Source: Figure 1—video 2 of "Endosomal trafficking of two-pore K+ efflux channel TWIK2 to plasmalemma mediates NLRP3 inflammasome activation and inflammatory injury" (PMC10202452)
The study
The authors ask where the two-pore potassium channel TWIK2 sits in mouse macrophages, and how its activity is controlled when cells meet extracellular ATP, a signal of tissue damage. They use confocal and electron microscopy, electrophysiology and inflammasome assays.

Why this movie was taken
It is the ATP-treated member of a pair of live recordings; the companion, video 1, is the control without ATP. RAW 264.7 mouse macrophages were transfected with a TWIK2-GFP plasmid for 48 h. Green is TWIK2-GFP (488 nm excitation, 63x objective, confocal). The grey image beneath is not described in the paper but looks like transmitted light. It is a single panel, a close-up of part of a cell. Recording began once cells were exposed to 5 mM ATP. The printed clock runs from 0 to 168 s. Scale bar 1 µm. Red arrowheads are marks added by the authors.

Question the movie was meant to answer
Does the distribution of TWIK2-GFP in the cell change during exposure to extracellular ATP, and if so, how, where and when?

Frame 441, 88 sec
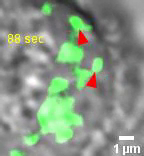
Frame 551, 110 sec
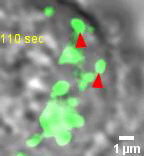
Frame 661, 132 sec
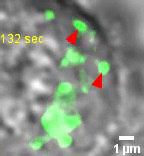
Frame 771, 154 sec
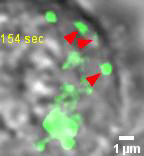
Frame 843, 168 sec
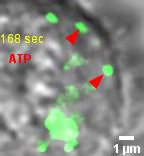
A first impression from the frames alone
The bright marked bodies may be what is left behind, and the fading haze may be the TWIK2 that is moving. Seen: the marked lobe becomes isolated mainly because its parent fades around it (114-124 s), not because it travels away. The upper lobe of the large compartment and the body of the uppermost compartment later turn into faint granular patches, while the edge bodies stay compact to 168 s. Known: most exocytic carriers are far smaller than these bodies of about 0.9 µm, and fine tubules or small vesicles would look like dim haze at this resolution. Inference: the channel reaching the surface, if any does, could leave in carriers too small to resolve. The large bodies would then be residual compartments. This reverses the usual reading of the marked structures. Loss of focus is the main rival.

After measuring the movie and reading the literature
Fading compartments in a drifting single-plane movie
In the one ATP-treated macrophage filmed, some channel-filled compartments fade while a nearby bright body stays almost still, but the lost signal is not seen to arrive anywhere, so the movie cannot show that the fading part is the channel on its way out.

What cannot be tested comes first: this is one cell, one optical plane and one ATP movie, with no depth information, so whether the lost label left the plane or left the compartments is open.

The source authors filmed TWIK2-GFP, a potassium channel held in endosomes, in a macrophage given ATP, and arrowed two compact bodies near the edge as channel reaching the membrane. The first reader proposed the reverse: these bodies are left behind and the fading haze travels.

The fade is real. All four inner sites tracked lose signal; the branch that carried the marked lobe drops from 79 to 46 units within 4 s (116-120 s). The control shows no fade (0 of 1). The lobe holds its brightness, and the reader was right that it is isolated by loss of its parent. The whole image, areas outside the cell included, slides about 1.3 um in x and in y, while the control hardly moves. With that removed, the lobe shifts only about 0.16 um between 108 and 168 s, so its apparent glide in that period is mostly image drift. Earlier it did move about 0.6 um outward. One part of the observation fails: of three edge bodies, one is steady, one shrinks and dims, and one brightens.

The interpretation is not reached. Label on its way out should spread or arrive somewhere. The gain is about an eighth of the loss, the zone next to the edge shows no lasting rise, and the uppermost body shrinks in place instead of spreading. This negative is weak, because faint signal may be clipped and bright signal is saturated. The grainy texture is not evidence of vesicles.

Departure from the plane by focus or height change is my best guess, at about 45%, lower than drift alone would suggest. A test went against it: the fade speeds up while lateral drift slows (correlation -0.45 over 12 windows), and inner transmitted-light texture stayed equally sharp. Vertical rearrangement of endosomes or export in fine carriers, about 20% each, would fit too. The capacitance rise in Fig. 3A is far more membrane than a few such bodies could add, but comes from other cells.

The paper prints the fade in Fig. 1A without comment and already draws a pool feeding smaller carriers. Small Rab11-dependent carriers are established for other cargo. What remains is a caution: after 108 s this movie gives little evidence that the marked lobe moves outward, and none that the haze does. Z-stacks with focus lock, or photoactivation with TIRF, would decide.

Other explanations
1. Dispersal into carriers too small to resolve, leaving residual bodies (first reader): about 20%. For: the lobe is nearly still during the fade (1 of 1), and lateral drift does not track the fade. ATP raises membrane capacitance by about 6 pF within minutes in other macrophages; at the standard 1 pF per 100 um2 that is some 200 bodies of 0.9 um, so a few large bodies could not supply it (inference, different cells). Source EM shows gold clusters on the 100 nm scale. Against: no spread and no arrival is seen, though weak signal may be clipped; 1 of the 2 arrowed bodies fades too.
2. Whole compartments change shape, merge or move vertically in the cell, without fine carriers: about 20%. For: losses at different times, little correlation between objects; early 0.6 um motion of the lobe. Cannot be separated from focus change here.
3. Authors' reading, arrowed bodies travel to and join the membrane: about 8% as shown here. For: 0.6 um outward motion before 108 s (1 of 1 lobe). Against: later apparent motion is mostly drift; no membrane marker or fusion event in this movie.
4. Photobleaching: about 4%. Control area does not fall; lobe holds while neighbours fall.
5. pH quenching of GFP: about 3%. Ends of K2P channels face the cytosol (established knowledge), so the tag should not sense lumen pH. Not tested.

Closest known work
Nearest: PMC10202452 (source, opened): same movie; reads the compact bodies as translocated channel; pool-and-carrier model drawn; fade not discussed. What is left as new is only the measurement that the marked lobe is nearly still in 1 cell while its parent fades.
PMC12154881 (opened in passages): same channel in RAW264.7, translocation within 2 min of ATP with a membrane stain; no parent fading or carriers in those passages.
PMC4571095 (opened in passages): TIRF resolves fusion of transferrin receptor-EGFP recycling vesicles in HeLa, about 16 events per cell per min, Rab11- and exocyst-dependent; same kind of route, different cargo and cell.
PMC5428834 (opened in passages): TWIK2 enlarges lysosomes in MDCK cells (0.29 vs 0.12 um2); no ATP or dispersal in those passages.
PMC8353527 and PMC7199855 (abstracts only): endosomal export through thin or Rab8/10/11-dependent tubules and vesicles; known principle, different cargo.

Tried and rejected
Drift rate as a proxy for focus loss: came out against the focus account (-0.45). Spread of a fading body: it shrank, so neither blur nor an expanding haze. Granule persistence: rejected, a dark area scored 0.77 against 0.72 for the patch. Fixed-window transmitted-light sharpness: replaced by moving windows, whose 0 s left value (43.6) is spoiled by overlay or frame fill. Raw speed of the lobe: mostly drift, so rejected as motion in the cell. Brightening of bodies as label arrives: not measurable, saturated. Synchrony of losses: small correlations, does not exclude focus as depths may differ. Edge tracking by correlation: poor (minimum 0.68), not used.

